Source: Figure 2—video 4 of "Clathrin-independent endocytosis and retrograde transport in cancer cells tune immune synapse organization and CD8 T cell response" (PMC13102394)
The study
The authors ask how human cancer cells take up and traffic adhesion proteins that take part in contacts with CD8 T cells, and whether endophilin A3 (EndoA3), a membrane-curvature (BAR-domain) protein, is involved.

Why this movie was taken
To watch EndoA3 and the adhesion protein ICAM1 together at the plasma membrane. The cells are LB33-MEL, a human melanoma line without detectable EndoA3 of its own, stably expressing EndoA3-GFP (green) and transiently expressing ICAM1-mScarlet (red). Live TIRF microscopy shows only fluorescence at or very near the membrane facing the glass. Left: full-size view with a white box; right: enlargement of the box. According to the caption, a white arrowhead marks a punctate ICAM1 structure; it is not visible in the first and last frames checked. One frame per second for 2 min; printed clock 00:00 to 02:00 (min:s). Scale bars 10 µm (left) and 2 µm (right). Identification rests on the file name and layout; sibling movies look similar.

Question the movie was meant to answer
How do the EndoA3 and ICAM1 signals behave over time at the cell surface, and are they related in space and time?

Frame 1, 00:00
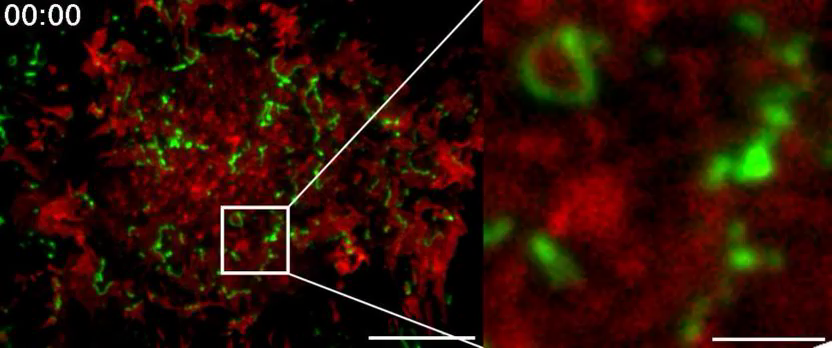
This melanoma cell displays ICAM1, a transmembrane adhesion protein that binds the integrin LFA-1 on CD8 T cells, so the amount kept at its surface should influence how well T cells grip it. Endocytosis helps set that amount. Endophilins are dimeric BAR-domain proteins that bind and bend the inner leaflet of the membrane. In other work, endophilin A3 drives clathrin-independent uptake of the adhesion protein ALCAM. The movie asks whether ICAM1 gathers where EndoA3 assembles, and whether the two then leave the membrane together. Because this line has no detectable EndoA3 of its own, the GFP fusion supplies it, possibly at more than natural levels.

At the start, ICAM1 spreads unevenly over the adherent membrane, with dense patches toward the ragged cell margins that are probably folds or protrusions. EndoA3 is instead concentrated in discrete spots and winding, tubule-like threads, as expected of a protein that assembles on curved membrane. In the enlarged area it forms bright clusters and a ring about 1 µm across enclosing some ICAM1, while a broad ICAM1 patch nearby lacks EndoA3. The two proteins are thus mostly separate, and no clear ICAM1 spot sits on an EndoA3 cluster. A single frame cannot show uptake.

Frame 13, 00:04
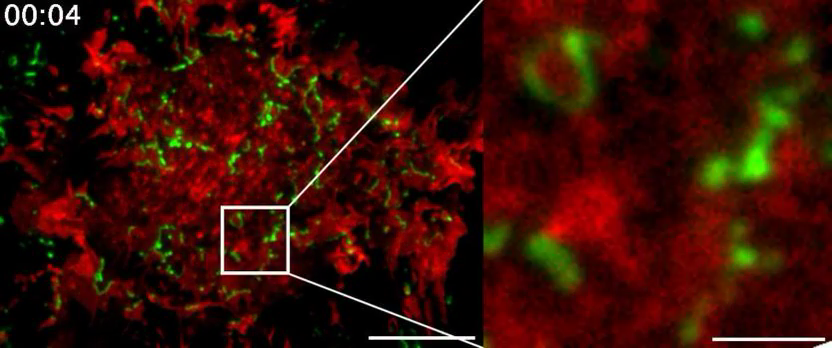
EndoA3 stays assembled at nearly all the same sites over these four seconds: the ring, the chain of clusters and the short rod beside the broad ICAM1 patch all persist. These are therefore not structures that form and leave within a second or two, and they may be longer-lived tubules or membrane folds lying close to the glass. Small changes do occur within them. EndoA3 evens out along the rod as its brighter end dims, either because molecules redistribute along it or because that end tilts slightly out of the TIRF field.

ICAM1 rises by about a quarter over the whole adherent membrane between 00:00 and 00:01, too fast and too even for local delivery, so it is probably a change in illumination or in the fluorophore. Against that rise, ICAM1 where its patch touches the end of the rod only dips at 00:02 and recovers a second later, so it shows no steady recruitment. The two proteins meet edge to edge here and hardly overlap. Contact alone could be chance in such a crowded membrane, and neither protein visibly leaves the surface together with the other.

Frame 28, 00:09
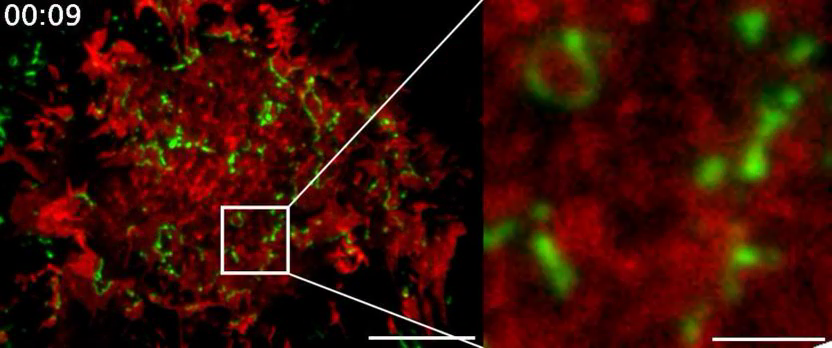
The broad ICAM1 patch loses its contact with the EndoA3 rod and then fades. ICAM1 stays dense where the two touch until about 00:06, then the patch rounds up, clear of the rod, and is much dimmer by 00:09. At about 1 µm wide it is large for a single endocytic carrier, so the membrane probably lifted from the glass or its ICAM1 spread sideways. Uptake cannot be excluded.

EndoA3 does not fade with it. The rod sharpens, and a small new EndoA3 spot appears just beyond its end at about 00:07 and brightens over the next two seconds. This could be fresh assembly, a piece of tubule separating, or a structure moving into the TIRF field. It holds no obvious ICAM1, and a small ICAM1 spot seen near 00:08 away from EndoA3 is gone a second later.

The ring and cluster chain persist. Far from them, one side of the cell margin draws back: between 00:05 and 00:09 it loses about half of its ICAM1 and nearly half of its EndoA3 signal, probably by retracting or lifting off. Both proteins can thus leave the TIRF field together without endocytosis.

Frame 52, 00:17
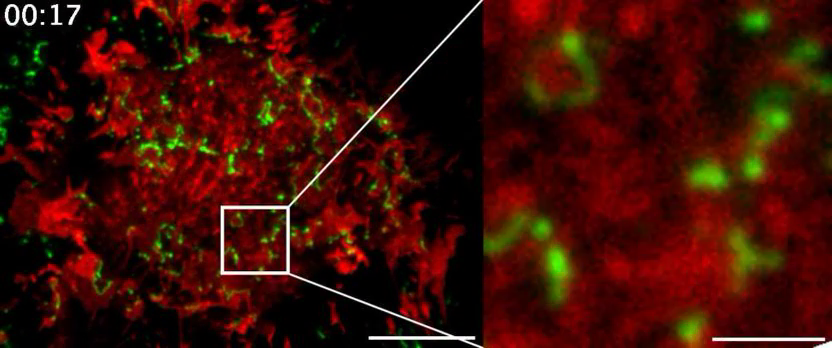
EndoA3 remodels its existing structures more than it builds new ones. The small spot that appeared beyond the rod persists, and a neighbouring thread lengthens towards it until thread, spot and rod form a nearly continuous bent line by about 00:14. This favours a tubule coming into the TIRF field or gaining EndoA3 along its length over a piece splitting off. In the cluster chain, the brightest end loses about a fifth of its EndoA3 until the two ends are nearly equal, while the cluster beside it elongates, probably through redistribution or tilting of the membrane. The ring persists.

ICAM1 changes faster. The broad patch, which I described as fading, brightens again at 00:10, then shrinks and disperses by 00:13, so it was not lost in one step. A compact ICAM1 spot holds its place from about 00:11 to 00:15 and is lost by 00:17. It lies roughly 0.7 µm from the elongating cluster, which stays behind, so uptake of the spot is possible but a joint departure is not shown.

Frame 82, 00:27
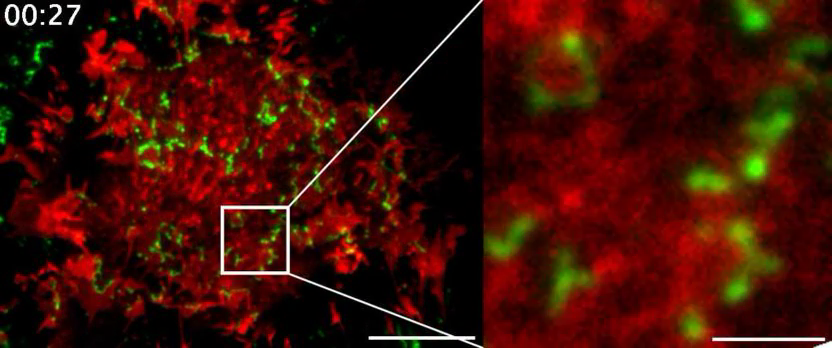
EndoA3 now breaks up and rebuilds the bent line within seconds. The spot linking thread and rod dims from about 00:18, is only a faint bridge by 00:22–00:23 and is gone by 00:25, while the thread stays. As the link fades, the rod sprouts a side branch, visible by about 00:22 and longer by 00:27, when the rod itself has dimmed. EndoA3 may be disassembling from one stretch and assembling on another, or a flexible tubule may be moving through the TIRF field. A second branched EndoA3 structure also gains a bright arm end, so branching is not unique to one site. The ring's rim becomes patchier.

ICAM1 does not visibly leave with the lost link. The new branch extends toward a small ICAM1-dense area that was already there, wavering, before the branch formed, so adjacency could be chance. A brighter, compact ICAM1 spot appears beyond the thread's tip only at 00:27, clear of EndoA3; its persistence is untested.

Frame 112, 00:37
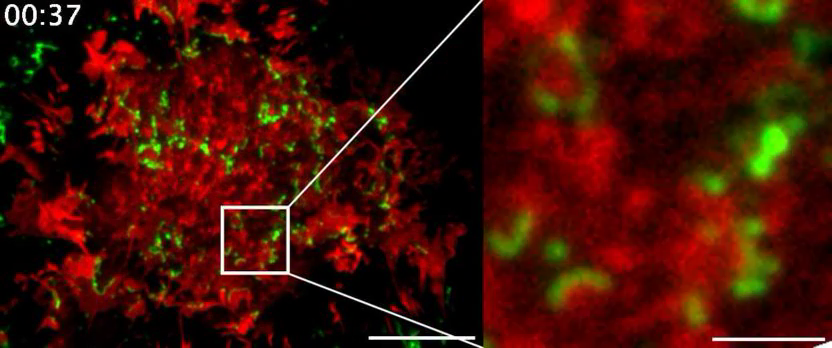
EndoA3 keeps shifting along structures that otherwise persist. On the rod, the newly sprouted branch and the base merge into a smooth arc by about 00:35, while the upper arm shrinks to a separate spot by 00:37. A flexible tubule bending near the glass would explain this, as would disassembly of one stretch and assembly on another. In the cluster chain, a diffuse stretch condenses into a second bright spot by 00:33, which becomes the brightest and then joins its neighbour. The elongated cluster beside the chain shrinks from its far end, but transfer between them is only a guess.

ICAM1 follows a different rhythm. The compact spot of 00:27 is gone a second later, so it was flicker. Another, seen at 00:32–00:33, disperses by 00:35 more than 1 µm from the nearest bright EndoA3 arm, which dims only afterwards. A broader ICAM1 patch gathers below the ring, and a small spot appears by 00:35, clear of EndoA3. Joint departure is still not shown.

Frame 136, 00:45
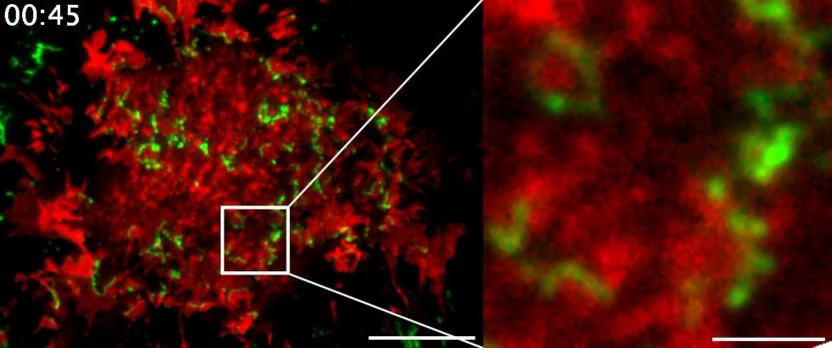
EndoA3's arc, formed from the old rod, now shows the closest meeting with ICAM1 so far. From about 00:41 its far end reaches toward a wavering ICAM1 patch, and at 00:43 a compact ICAM1 focus overlaps the tip. By 00:45 the focus has broadened into a patch along the lengthened end, so ICAM1 was not lost with EndoA3. A tubule swinging into ICAM1-rich membrane, or brief ICAM1 capture at a curved tip, would both fit.

The separate EndoA3 spot drifts toward the thread by 00:39, then back toward the arc, and dims to a faint bridge by 00:45, which favours a mobile piece of membrane over one fixed site. Another EndoA3 spot fades within diffuse ICAM1, and the chain's lower lobe dims.

Below the ring, ICAM1 condenses by 00:39 and disperses by 00:42. A small spot near the thread's tip at 00:43 then gives way to a broader band, more like lateral reshuffling than uptake.

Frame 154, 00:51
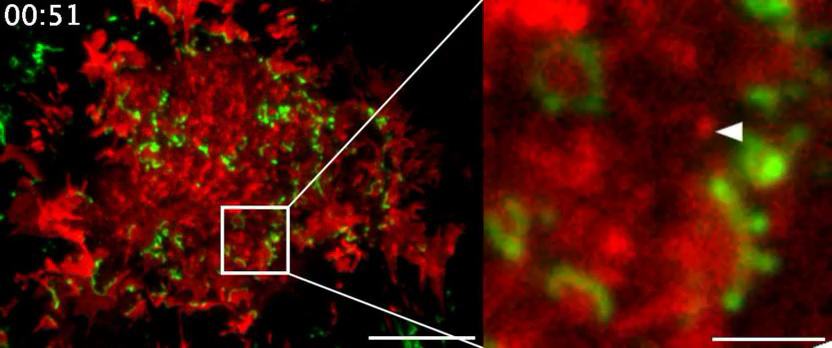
A compact ICAM1 spot, the one the authors mark, appears beside the EndoA3 cluster chain at 00:50 and is somewhat brighter at 00:51. Nothing stands out there at 00:49, so most of its contrast arrives within one second. A carrier coming up from inside the cell, or membrane moving closer to the glass, would do this; ICAM1 gathering in a small membrane domain would also fit if it is quick. The spot carries no obvious EndoA3 and lies just under 1 µm from the edge of the brightest cluster, so recruitment by EndoA3 is not shown. Two seconds are also too few to separate it from earlier flickers.

The ICAM1 patch at the arc's tip does not stay captured. It condenses against the arc by 00:48, then its densest part shifts about 0.3 µm away, leaving a roughly 0.5 µm focus clear of EndoA3 by 00:50. The arc stays and curves more, which weakens stable capture and favours a passing contact.

The brightest EndoA3 cluster rounds up and its neighbours resolve into separate spots, probably through redistribution along membrane that stays in place. The faint bridge between thread and arc fades out as the thread itself closes into a loop, while the ring's bright spot evens out along its rim.

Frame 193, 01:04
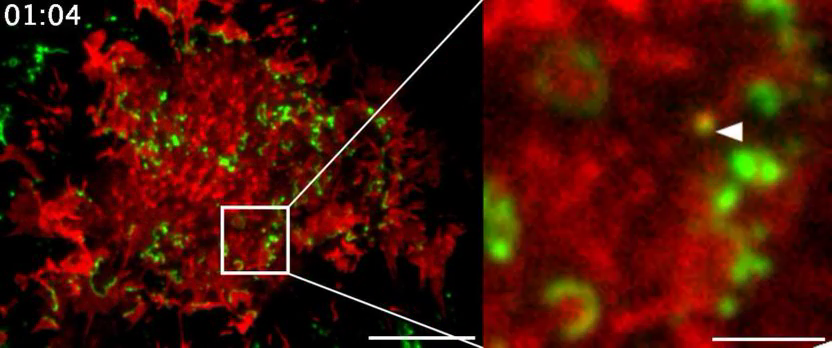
EndoA3 now joins the marked ICAM1 spot, the first convincing sign here of the two proteins sharing one small structure. The spot outlasts earlier flickers. ICAM1 is there without detectable EndoA3 through 00:56; EndoA3 becomes clear within one second at 00:57 and nearly doubles by 01:04, while ICAM1 drops by about 40% between 01:00 and 01:03 and then partly recovers. This order argues against EndoA3 starting the ICAM1 cluster. It fits EndoA3 binding a membrane patch that already holds ICAM1 once it begins to curve, as in a forming endocytic carrier, or binding a carrier that has just arrived. The spot is not fixed: it wanders within about 0.3 µm, toward the cluster chain by 01:00–01:03 and back by 01:04, as a loosely tethered patch or carrier might. It stays separated from the chain, so EndoA3 probably arrives from the cytosol rather than by a cluster sliding over. The spot is still at the surface, so uptake is not yet shown.

Larger EndoA3 structures remodel without such a partner. The brightest cluster resolves into two compact spots by 00:59–01:02, and the arc curls into a hook, while the ICAM1 focus near it spreads and disperses by 00:59.

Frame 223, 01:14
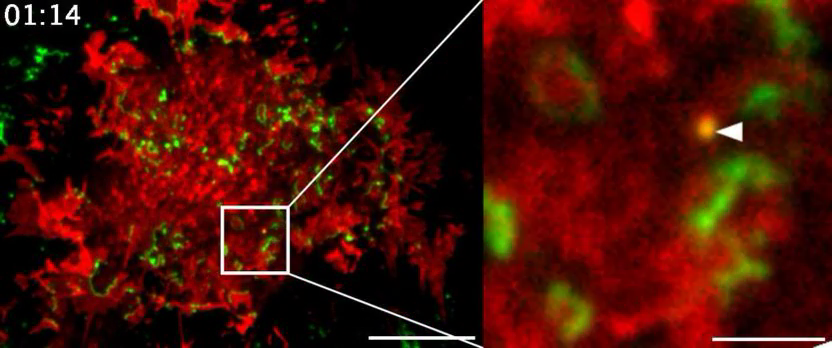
EndoA3 and ICAM1 stay together in the marked spot, which is now a lasting shared structure. Both brighten by roughly 40% in the single second to 01:05, and the spot keeps both through 01:14, about 17 s after EndoA3 first appeared there. A joint jump of this kind fits the structure moving closer to the glass better than separate recruitment of each protein. From then on ICAM1 fluctuates without a clear trend, while EndoA3 eases by about 15%, so nothing shows further ICAM1 being loaded. The spot also settles, staying within about 0.1 µm, as expected of an attached invagination or a docked carrier. In other work, most EndoA3 spots last less than 30 s but are far longer-lived where the cargo CD166/ALCAM is clustered (PMC7081352); a similar stabilisation by cargo is possible here. The spot remains at the surface, so uptake is not yet shown.

In the neighbouring chain, EndoA3 joins the compact spots into a continuous rod by 01:07, as the outer spot turns diffuse; the rod's upper end then dims by 01:14. This fits redistribution along a tubule, without a matching ICAM1 focus. The hook also shrinks and closes up.

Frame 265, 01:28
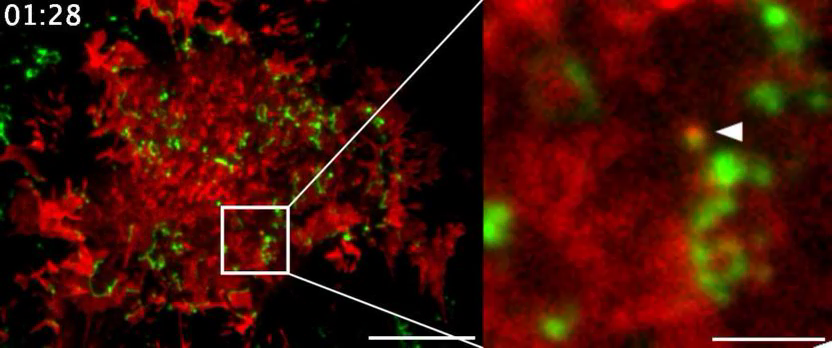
The shared ICAM1-EndoA3 spot begins to lose EndoA3 and to move, the first sign that its state is changing. EndoA3 is steady until about 01:20, then drops by about a third by 01:24–01:28, while ICAM1 stays near its former level through 01:26 and is only slightly lower at 01:28. The spot therefore becomes relatively richer in ICAM1 because EndoA3 falls, not because ICAM1 gathers. It drifts from about 01:20 as well and by 01:28 lies about 0.3 µm from where it sat. EndoA3 coming off a carrier that has separated would look like this, but so would an attached invagination tilting, or EndoA3 simply unbinding from a patch still in the membrane. At 01:28 ICAM1 and EndoA3 are slightly offset, perhaps sorted along a short tubule, or separated only because the spot moved between exposures.

In the neighbouring chain, EndoA3 breaks the rod into spots and brightens strongly at its upper end, while the branched structure below closes into a new ring around some ICAM1 by 01:21. The old ring's rim fades to an arc and the former hook condenses to a spot, which fits tubules continually reshaping without co-departing ICAM1.

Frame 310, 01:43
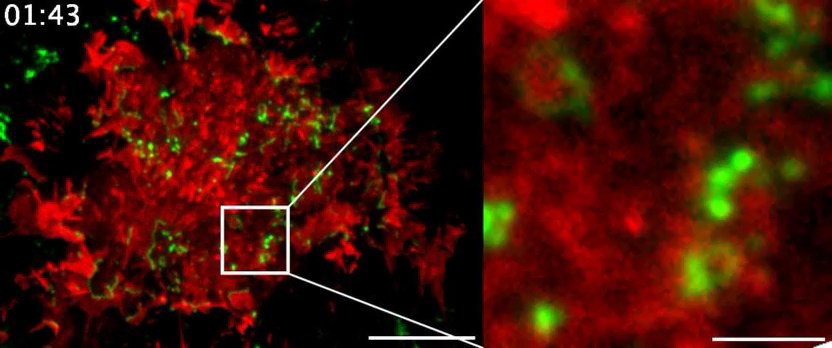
The shared spot loses its two proteins in turn: EndoA3 first, ICAM1 a few seconds later and abruptly. Both dim a little around 01:29–01:31, and ICAM1 recovers by 01:33. EndoA3 then falls by half between 01:33 and 01:35 and is only a weak residue from 01:36. ICAM1 stays a compact spot at roughly 70–80% of its earlier contrast until 01:40, then is lost within one second, by 01:41. ICAM1 thus persisted about 50 s, with clear EndoA3 for roughly 40 s of that. EndoA3 leaving shortly before a carrier pinches off and moves inward would give this order, and such a sudden ICAM1 loss fits departure better than slow decay. A patch that collapses and spreads sideways is not excluded, because a faint, broader ICAM1 haze flickers at the site at 01:42–01:43. Scission itself is not seen.

EndoA3 stays bright in the neighbouring chain, so bleaching cannot easily explain the loss. The chain extends, resolves into three spots and loses its link to the lower ring by 01:43. The old ring's rim partly refills. Elsewhere, compact ICAM1 foci without EndoA3 come and go from 01:37; one keeps its place from 01:39 to 01:42, then a focus is found about 0.5 µm away at 01:43, either moved or newly formed.

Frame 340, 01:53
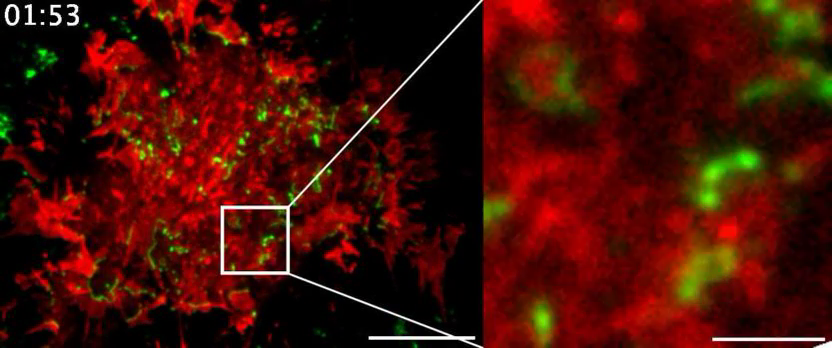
EndoA3 keeps reshaping its larger structures, and the marked shared spot does not return, so its loss was more than a brief flicker. This supports departure but still does not show scission.

The compact ICAM1 focus without EndoA3 that turned up in a new place at 01:43 holds there through 01:45, is weak by 01:46 and gone by 01:48. Visible EndoA3 is thus not required for a focus to form or disappear, although this one lasted only seconds, far less than the shared spot. Another ICAM1 focus appears against the lower ring's rim at 01:51, then sharpens slightly away from it by 01:53 without obvious EndoA3. It could be newly gathered ICAM1 or an arriving carrier.

In the chain, EndoA3's lower spot turns diffuse by 01:46, condenses again by 01:51, and joins the others in a curved line by 01:53. The lower ring fills in and its bright side dims, with EndoA3 and ICAM1 overlapping there. ICAM1 within it stays at about twice the level of the surrounding membrane, so this ring loses none of its cargo; redistribution along a tubule, or its tilting within the TIRF field, explains the change better than uptake.

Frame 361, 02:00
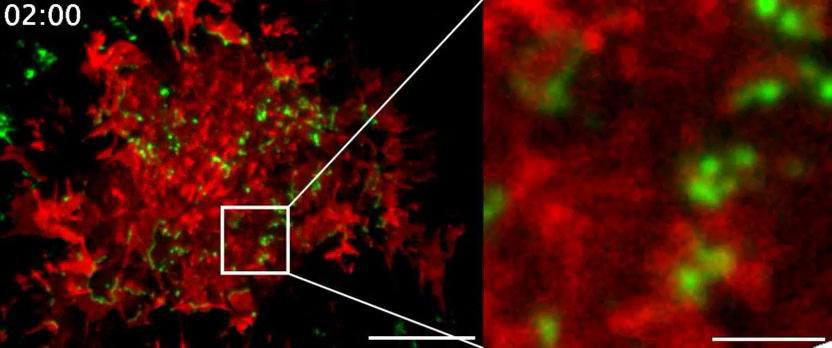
EndoA3 keeps remodelling its persistent structures to the end, and the marked shared spot stays absent. In the chain, EndoA3 thins along the curved line from about 01:55 while its lower spot broadens, leaving a compact three-lobed cluster with a weakly linked outer spot by 02:00. The filled lower ring resolves into two lobes, still overlapping ICAM1. The old ring, outlined by EndoA3 since the start, opens into a weak arc. Redistribution along a tubule, or its tilting, explains these changes better than uptake.

The ICAM1 focus near the lower ring weakens from 01:55 and merges into diffuse signal by 01:57–01:58, without obvious EndoA3, so it was brief and may simply have dispersed. A new ICAM1 spot beside the old ring at 02:00 is untested.

Overall, the two proteins are related at one small site: ICAM1 appeared first, EndoA3 joined about 7 s later, EndoA3 then declined from about 01:20 and was mostly gone by 01:36, and ICAM1 vanished abruptly at 01:41. That fits EndoA3 acting on an ICAM1 carrier and coming off before it leaves, but one event shows neither scission nor that EndoA3 is required. Most EndoA3 here occupies longer-lived structures.

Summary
ICAM1 on the melanoma surface is available to bind T-cell LFA-1, and endocytosis can lower that supply. EndoA3, a BAR-domain protein, binds and bends the inner leaflet of the membrane. For most of the two minutes EndoA3 occupies threads, rings and clusters that bend, break up and re-form over seconds without vanishing, probably tubules or folds near the glass. ICAM1 is spread broadly, with patches and foci that flicker beside these structures, as at the arc's tip at 00:43–00:50, with no joint departure. Total ICAM1 at the adherent membrane does not fall.

One site behaves differently. A compact ICAM1 spot appears within a second at 00:50 beside, but separate from, the EndoA3 chain. EndoA3 joins it abruptly at 00:57, and both brighten together at 01:05. EndoA3 declines from about 01:20, as the spot drifts about 0.3 µm, and is only a weak residue from 01:36. ICAM1 stays compact until 01:40 and is lost within one second; only a faint haze follows, and the spot does not return by 02:00. This fits a carrier that sheds EndoA3 and then leaves the membrane.

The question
Partly answered. EndoA3 and ICAM1 are related in space and time at one small site: ICAM1 alone at 00:50–00:56, both from 00:57 to about 01:35, mainly ICAM1 until 01:40, neither as a distinct spot afterwards. EndoA3 remains bright in the neighbouring chain, so bleaching cannot easily explain the loss. Elsewhere the proteins are mostly separate, or touch only briefly, so the association is selective or rare, and a single event could be chance. In another movie of this study, of a different LB33-MEL cell, a compact ICAM1 spot and EndoA3 appear together at 01:12, ICAM1 goes by 01:18–01:19 and EndoA3 stays about 15 s longer, so the order of arrival and loss is not fixed. TIRF loss does not prove scission: the retracting margin loses both proteins at 00:05–00:09 without any sign of endocytosis. An arriving carrier that docked and left, or lateral spreading, remains possible. The movie also cannot show that ICAM1 uptake needs EndoA3.

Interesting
1. ICAM1 is present about 7 s before EndoA3 is detectable and outlasts it by about 5 s. EndoA3 may recognise a patch already curving rather than start it, and come off before departure. Confidence is low to moderate: one event, faint EndoA3 could be missed, and the ICAM1 spot appears so suddenly that it may have arrived as a carrier. Test by aligning many events in time, at endogenous or low EndoA3 levels.

2. ICAM1 foci without visible EndoA3 (01:37–01:47) come and go within seconds, sooner than the shared spot, whose EndoA3 lasts about 40 s. In other work, about 90% of EndoA3 spots last less than 30 s, but about 80% of those at CD166/ALCAM clusters exceed 50 s, read as cargo stabilising EndoA3 (PMC7081352). ICAM1 might do the same, or the brief foci could be another pathway or simple dispersal. Confidence is low. Compare lifetimes with and without EndoA3, using a pH-sensitive ICAM1 tag or acid quenching to detect internalisation.

3. Most EndoA3 sits in persistent, remodelling structures. Across the cell the remodelling goes both ways: a long thread on one side breaks into spots by 01:20, while pieces elsewhere join into a smooth thread several micrometres long by 01:52. These could be tubules awaiting scission, a reservoir, or an effect of expression level. The remodelling is clear; its meaning is not. Test with photobleaching recovery, correlative electron microscopy, dynamin or actin inhibition, and varied expression and light dose.

